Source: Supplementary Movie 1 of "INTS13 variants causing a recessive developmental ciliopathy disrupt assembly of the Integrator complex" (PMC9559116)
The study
INTS13 is a subunit of the Integrator complex, which associates with RNA polymerase II. The authors study INTS13 variants from two families with a developmental disorder and ask what the gene does in human cells, Drosophila and Xenopus laevis embryos, including whether it has a role in cilia.

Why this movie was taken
Tadpole skin carries multiciliated cells with motile cilia. According to the supplement, this is the mucociliary epithelium of uninjected tadpoles, the control for tadpoles injected with an ints13 morpholino (Movie 2). The main text instead cites Movie 1 for liquid movement around the body and Movie 2 for ciliary beating, in morphants and controls, so the exact match is not fully certain. The file is one greyscale panel with no labels; no fluorescent marker is mentioned. Tadpole stage, frame interval, playback speed and scale are not given. Many frames are repeats (2856 frames). The paper does not identify individual structures in the frames.

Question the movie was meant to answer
What motion, if any, is seen at the skin surface of an uninjected tadpole?

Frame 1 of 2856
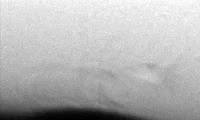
The tadpole's skin is a mucociliary epithelium, seen here probably edge-on: the opaque, gently domed mass is most likely the pigmented, yolk-rich epidermis, and the clear space beyond it is the surrounding medium. In other work on Xenopus, multiciliated cells scattered among mucus-secreting goblet cells each carry a hundred or more motile cilia. Axonemal dyneins, powered by ATP, slide the microtubule doublets to bend each cilium through a stiff power stroke and a curled recovery stroke. Cilia aligned by planar polarity and flow beat together, sweeping fluid and mucus along the body, usually from head to tail.

INTS13 belongs to Integrator, which processes RNAs and tunes transcription by polymerase II, so its loss could affect cilia indirectly through gene expression. This uninjected animal supplies the baseline against which ints13 morphants are judged.

At this instant, faint curved strands arch over the epidermis and lean the same way, with a sharper, more refractile streak nearby. They are probably cilia of one or more tufts caught in mid-bend, although mucus strands could look similar, and without a label their contrast is weak. A single frame cannot show beating or flow; strands that bend and return repeatedly while anchored to the skin would support cilia.

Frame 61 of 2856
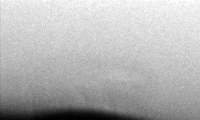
The filaments above the skin bend repeatedly while the epidermis beneath them stays still, which favours motile cilia beating from an anchored base over drift of the whole animal. The refractile streak, now a patch over the flank, dims, then brightens and fades in nearly alternate images, with faint arching or steep strands taking its place in between. When the patch is brightest, dark strands also lie low along the dome. By now only a hazy band remains close to the skin.

Dynein-driven bending would carry a tuft in and out of a curved posture that refracts light, with axonemes sliding out of step enough to blur the bundle at other moments. Swinging out of focus could also erase the strands. Mucus carried past by flow should not come back to the same place several times, but no strand can be followed to its base, so it is not excluded. Each cycle is seen in only about two images, too few to give the direction of a stroke, and without the frame interval its frequency is unknown.

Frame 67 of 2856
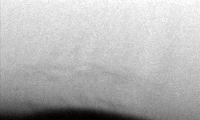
The filaments over the epidermis have swung back out into the medium. Faint strands again arch well clear of the skin and slope down along its flank, where a moment ago only a low haze remained, while the skin outline stays nearly fixed. The return of a similar arch over the same stretch of skin is what an anchored, repeatedly bending tuft should do, so it strengthens the case for beating cilia over mucus simply carried past. The probable driver is dynein activity switching between opposite sides of each axoneme, which reverses the bend and re-extends the cilia.

The change appears whole, probably within one distinct image, so the movement is fast relative to the sampling. No intermediate posture shows which half is the power stroke, and slower sampling than the beat could hide whole cycles. The bases remain unresolved, so different cilia, or a fresh mucus strand, could have come into view.

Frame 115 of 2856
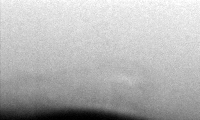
The cilia keep alternating between a curved posture and more open ones, so repeated bending from anchored bases is now more likely than passing mucus. A refractile patch, probably light refracted by a curved bundle, returns over the flank in nearly every second image; in between, steep or arching strands or haze replace it, while the skin stays still. Over its first returns the patch lies farther and farther down the flank, then it reappears back toward the dome and weaker.

Dark strands gather in a band hugging the skin in several of these images, mostly when the patch lies far out, and are missing when it lies nearer the dome. Parts of one bundle, or neighbouring cilia beating at a steady phase difference as in the metachronal beating known from other ciliated epithelia, would behave this way.

With only about two images per cycle, the outward shift of the patch may come from sampling the beat at a drifting phase, so it shows neither the speed nor the direction of a stroke. Bases remain unresolved, and no tracer reveals fluid flow.

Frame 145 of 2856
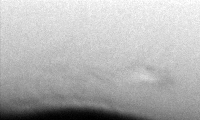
The filaments alternate between two postures, the clearest sign yet of rhythmic ciliary beating. In one, an arch curls around the refractile patch over the flank; in the other, the patch is gone and faint strands arch or slope across the region. The patch returns three times, each time a little farther down the flank, while the skin stays still. Drifting mucus would not readily vanish and return like this, whereas anchored cilia driven by cyclic dynein activity should.

The alternation suggests that the sampling captures roughly opposite phases of the beat, and the patch's slow shift is probably a stroboscopic effect. Neither the speed nor the direction of a stroke can therefore be read from it, and without the frame interval, frequency is also unknown.

Low strands beside the skin accompany the patch at the latest return, consistent with neighbouring cilia at different phases, although individual bases remain unresolved.

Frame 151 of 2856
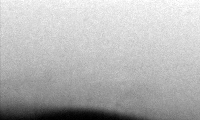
The cilia over the flank have left the arched posture from one image to the next. The refractile patch and its dark curl are gone, the low strands beside the dome have dissolved, and only a soft darker haze remains above the flank, while the skin outline stays put. Loss of the patch at the next sampled phase fits the alternation already seen, with dynein-driven bending carrying the tuft out of the shape that refracted light.

Unlike in the off-phases just before, no clear arch or sloping strand replaces it. The cilia may be moving fast enough to smear during the exposure, perhaps in a power stroke, or splaying out of step so that they no longer form a dense, refractile bundle. Swinging out of focus would look the same, so this blank phase does not show that beating paused. It also cannot rule out that a mucus strand left the field; the patch returning over the flank would again favour an anchored beat.

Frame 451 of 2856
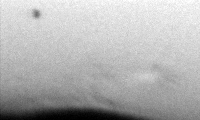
The cilia beat with a regular rhythm: the bundle's posture recurs about every 2.2 images, so the refractile patch comes and goes in near-alternation and a closely similar posture returns every nine images, while the skin stays still. This is the return that the blank phase left open, and it favours anchored, dynein-driven beating over a mucus strand leaving the field. The patch shifts both ways along the flank between returns, as expected when a beat is sampled at a drifting phase. The true beat could be faster if whole cycles pass between images.

The strands low on the flank keep an almost constant phase difference from the patch. Neighbouring cilia therefore probably beat in step with a fixed lag, perhaps through hydrodynamic coupling, although both features could belong to one tuft.

Compact dark particles now act as flow tracers. Two can probably be followed for three images each; both travel over the flank, away from the dome, and approach the skin, one of them to the edge of the field. Another seems to swing back before moving flankward, and one has just entered far above the dome, heading the same way. Cilia-driven flow toward the flank, with a back-and-forth part, would explain these steps.

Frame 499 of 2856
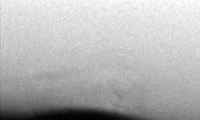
The cilia are probably driving fluid toward the flank. The particle that entered far above the dome moves flankward over the next two images and comes nearer the skin, crossing over a third of the field, and is then seen as a fainter, stretched blur slightly farther back before it is lost. Several successive steps in one direction fit debris carried by cilia-driven flow. The fading suggests that it also leaves focus, and the last blur could be a second particle.

The beat continues over still skin. The refractile patch returns in nearly every second image, with one extra, weaker appearance nearer the dome, as a slowly drifting sampled phase should produce. Between returns it gives way to a long, low arch or faint sloping strands, as now. Low strands lie along the dome and flank at most returns of the patch, so these cilia, or parts of one bundle, still appear to move in step.

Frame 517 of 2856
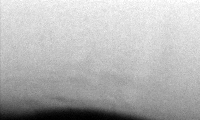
The cilia keep to near-alternation, bending close to the skin in every other image while the epidermis stays still. Dark strands, absent at first, lie along the dome and upper flank, vanish in the next image as a broad, faint arch stands farther out, then return as a shorter strand near the crest. Dynein-driven bending of anchored cilia, sampled near opposite phases, would give this order. The shorter strand on its return suggests that the sampled phase is still drifting, or that only some of the bundle is in focus.

A refractile patch lies far out beyond the flank with the first low strands, a weaker one sits nearer the dome without them, and none is clear when they return. This does not break their pairing: patch and strands are each visible through only part of the cycle, so a steady phase difference would show them together at some sampled phases and apart at others. No particle can be followed here, so cilia-driven flow gains no new support.

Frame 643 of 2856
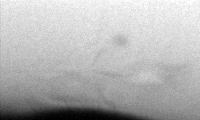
The cilia keep beating over still skin at the same rhythm, about one cycle per 2.2 images, and this interval gives better, though incomplete, evidence that they are anchored in it. Short oblique strands appear several times low on the flank, some seeming to reach the epidermis, as the proximal parts of cilia should; drifting mucus would be less likely to return to this spot. The bases themselves are still not resolved.

Farther out, the refractile patch comes and goes with the beat; it is bright over the flank twice late in the interval, lost in between, and is now broader, dimmer and flanked by dark strands. Cilia probably bunch into a coherent curve that refracts light, then splay or shift in focus as dynein-driven bending continues. Strands low on the flank keep a nearly constant phase difference from the patch, so the two probably move in step.

A blurred particle appears above the dome late on, steps toward the flank, then slightly back, and is now well along toward the flank. If it is one particle, it is moving back and forth with a net flankward drift, as fluid near beating cilia should.

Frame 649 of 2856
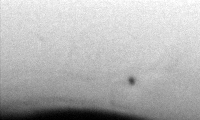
The cilia are probably moving fluid, because suspended particles shift along the flank while the skin stays still. The blurred particle noted last time apparently reappears sharper, slightly nearer the skin and flank, joined by a second one below it. Only one particle remains now, sharper still. If it is the lower one, it travelled down the flank at nearly constant height; if it is the upper one, it dropped steeply skinward. Either way the displacement has a flankward component, like the earlier particle step, though much shorter than that one. Uneven flow near beating cilia could explain the difference, as could mistaken particle identity. The sharpening suggests motion through the focal plane too.

The cilia themselves keep cycling: the refractile patch and outer strands are lost at once, and low strands over the dome fade, then return. A faint oblique strand low on the flank stays in nearly the same place, which modestly supports anchorage in the epidermis.

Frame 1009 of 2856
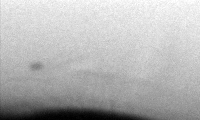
The cilia keep beating over still skin at the same steady rhythm, the bundle gathering into a dense refractile curve and dispersing again about every 2.2 images. At other phases the patch gives way to haze, a weak arc, or oblique strands low on the flank under a faint outer arch. Dynein-driven bending probably packs the cilia together at some sampled phases and smears or splays them at others. Strands low on the flank stay almost locked in phase with the patch, those over the crest less tightly, and those on the dome's other side only loosely, so coordination may weaken with distance or between cells.

The particles support cilia-driven transport. One lingers above the dome for several images, shifting back and forth, and a particle is then carried out over the flank and down toward the skin until it leaves the field. Two others, farther from the skin, also step flankward. Late on, particles beyond the dome's other side shift to and fro, one of them now stretched parallel to the skin. The to-and-fro steps suggest fluid pushed by each beat, with a net current toward the flank, although identities across the larger steps are uncertain.

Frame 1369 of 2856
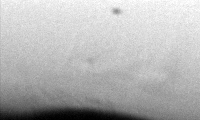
The cilia keep beating over still skin, and this interval adds to the evidence that they are anchored there. A short strand recurs at nearly the same place on the upper flank, first almost upright, then tilted. Later a long strand lies close along the dome and flank, and now several low strands fan over the crest. A tuft fixed at its base and swung by dynein-driven bending should show this changing tilt over a constant site, although the bases remain unresolved. About two images per cycle are too few to give the stroke direction.

The refractile patch keeps its regular rhythm, and the strands low on the flank follow it at a nearly constant lag. Those over the crest are now only weakly tied to it, and those on the dome's other side not measurably, so neighbouring cilia probably beat in step locally while others drift relative to them.

Early on, a particle beyond the dome's other side swings back and forth over several images, as fluid stirred by successive beats should, with no clear net step. A pair of particles above the dome later seems to shift flankward, while another farther out moves slightly back. Fluid is therefore being moved, but here its net direction is less clear.

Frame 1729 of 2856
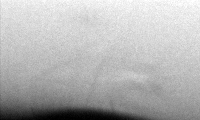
The cilia keep beating over still skin, and now give one of the clearest views of an extended shaft. A long, gently curved strand rises from just above the dome's crest and leans toward the flank, probably a cilium or thin bundle held nearly straight. Such a posture would suit a power stroke, but at about two images per cycle its direction of travel is unknown. A short, nearly upright strand stands on the upper flank, where a similar one stood partway through the interval; this return, apparently reaching the skin, strengthens the case for a fixed base there.

The refractile patch keeps coming and going with the same regular rhythm, locked to the strands low on the flank. Dynein-driven bending is therefore probably regathering the bundle into a similar curve on each cycle, though whole beats may pass unseen.

Particles again tend to move flankward. One far from the skin steps that way at the start, and another does so in successive images partway through. A third, close above the dome, shifts toward the flank and back again, and a faint one now far out cannot be linked to any of them. Flow toward the flank with a to-and-fro part near the cilia fits these steps.

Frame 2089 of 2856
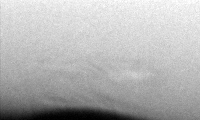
The cilia keep beating over still skin, and neighbouring cilia now show clearly different postures at the same moment. Partway through, a long strand stands upright near the dome's crest with its tip curved toward the flank, while a long, low arch crosses it. One shaft can hardly do both, so at least two cilia or bundles are probably at different beat phases, perhaps at different depths, as a metachronal wave would produce. The upright strand resembles the earlier extended one, and short upright strands again recur on the upper flank, which supports fixed bases there, though none is resolved.

Low strands fan over the crest with and without the refractile patch, yet both follow the same rhythm at a nearly steady lag, so different phases here do not mean independent beating. Stroke direction is still unreadable.

Particles show how the fluid moves in different places. One stays above the crest for many images, sinking close to the skin, drifting slightly away from the flank and rising again, as in a slow eddy. Others later swing back and forth between crest and flank, and one near the skin moves away from the flank. A further particle, after one backward step, travels steadily out over the flank and down toward the skin until it leaves the field, so flankward transport there is now better supported.

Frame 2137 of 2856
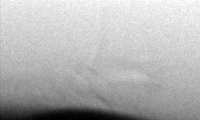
The cilia keep beating over still skin, and one site on the upper flank gives further support for an anchored base. A short strand stands nearly upright there partway through, and now a darker oblique strand seems to meet the skin at almost the same place, tilted back over the dome. Dynein-driven bending about a fixed base would change the tilt this way, although two neighbouring cilia could also do so.

The refractile patch and low strands are lost together, leaving a broad arch, return together, and are lost again to haze. They come back with a long, wavy outer arch, fade for a few images, and are both present now. This repeated pairing, in step with the beat, favours steady coordination between neighbouring cilia, or different parts of one bundle, over independent beating.

A faint, steep strand also rises unusually far above the crest now. It may be an extended cilium near a power stroke, but it cannot be traced to the skin, so a mucus thread remains possible. No particle reports flow here.

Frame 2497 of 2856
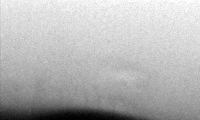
The cilia keep beating over still skin at an unchanged rhythm, and the bundle now returns to almost the same shape. Partway through, a refractile patch lies over the flank beneath a faint outer arc; after a nearly blank view and a different posture, the same pairing is back now. Passing mucus would be unlikely to recreate this shape, whereas anchored cilia with a reproducible, dynein-driven waveform should, when sampled again near the same phase.

The upper-flank site also holds: a short oblique strand meets the skin there twice more and is absent in other views. In one of these the patch lies farther out; in the other it is missing. Both matching views lack clear low strands, as the same sampled phase should. Across the interval the strands low on the flank keep a nearly constant lag behind or ahead of the patch, so the coordination seen last time holds.

A faint steep strand recurs above the crest early on while the other strands change, so an attached mucus thread remains as plausible as an extended cilium. No particle can be followed, so flow stays unmeasured.

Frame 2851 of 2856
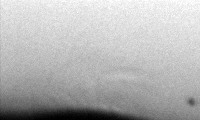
The cilia are still beating over still skin at the end of the recording, at an almost unchanged rhythm, and the bundle has returned once more to the shape it held last time: a refractile patch over the flank beneath a faint outer arc, now flatter and more drawn out. In between it passes through a long arch over the dome and flank, a patch farther out with low strands over the skin, and views without a clear patch. This recovery of shape supports a repeatable waveform driven by dyneins bending anchored axonemes. The strands low on the flank stay locked to the patch, while those on the dome's other side do not, as cilia of another cell might.

Particles again mostly move flankward. One steps that way partway through; late on, another above the dome does the same, and a sharp particle over the flank moves outward and down toward the skin, where it lies now. Others hover above the flank with small backward steps.

The control skin thus shows sustained, regular motion, most likely ciliary beating, and repeated particle steps that point to fluid transport toward the flank with a to-and-fro part. Beat frequency, stroke direction and the bases remain unresolved, because the frame interval is unknown and each cycle is caught in only about two images.

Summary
In *Xenopus* tadpole skin, multiciliated cells are known to lie among mucus-secreting cells. Axonemal dyneins bend their motile cilia against the surrounding fluid. Here the skin is probably seen edge-on, and its outline stays nearly fixed while filaments above it keep changing shape, most likely cilia beating from anchored bases.

From the first images to the last, a refractile patch over the flank, probably a curved bundle of cilia, comes and goes with one regular rhythm: a cycle about every 2.2 images, so a closely similar posture returns every nine. Its slow shifts reflect sampling at a drifting phase. Strands low on the flank stay almost locked in phase with it. Short strands recur at one upper-flank site, including at frame 1729, which supports a fixed base. Between frames 1729 and 2089, crossing strands suggest cilia at different phases.

Particles followed at about frames 216–226, 446–461 and 1996–2011 move toward the flank and nearer the skin, while others swing to and fro or linger above the dome. The rhythm holds to the end, although the contrast of the moving bundle varies.

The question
The movie largely answers it. The skin surface of this uninjected tadpole shows sustained, regular filament motion, most likely concerted ciliary beating. Frames 1–61 already show repeated cycling, 116–146 show near-alternation, and 2497–2851 show a similar curve recovered late. Still skin argues against movement of the whole animal, and regular return argues against passing mucus.

Fluid transport toward the flank is supported by several short particle tracks, though links across large steps are uncertain and no speed can be given. True beat frequency, stroke direction and basal attachment are unresolved, because the frame interval is unknown and whole beats may pass between images.

This movie alone cannot show what ints13 does. In the companion morphant recording, a short tuft moves irregularly without a dominant rhythm and no particle is seen carried past. With one recording of each and unknown intervals, that contrast is suggestive only, and the movie's assignment is itself uncertain.

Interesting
1. Coordination may fall off with distance: strands low on the flank hold a steady phase difference from the patch throughout, while those on the dome's other side are often barely tied to it. They could belong to another cell beating at a slightly different rate. I am confident of the flank locking, less so of the cause; high-speed imaging with labelled axonemes and basal bodies could separate the cells.

2. The rhythm hardly changes over the recording, and the bundle regathers into similar curves, as at frames 2497 and 2851. A shared dynein-driven waveform, perhaps held together by hydrodynamic coupling, could explain this. I am confident of the regularity, less so of its cause. Changing fluid viscosity while tracking the waveform would test this.

3. Particles near the cilia move to and fro, and one circles slowly above the crest around frames 1756–1836, while those over the flank leave outward and toward the skin. The flow may combine a pulse from each beat, an eddy and a net current. Confidence is moderate because particles may be mistaken for one another. Tracking dense microbeads at several heights, with and without dynein inhibition, would map cilia-driven flow.

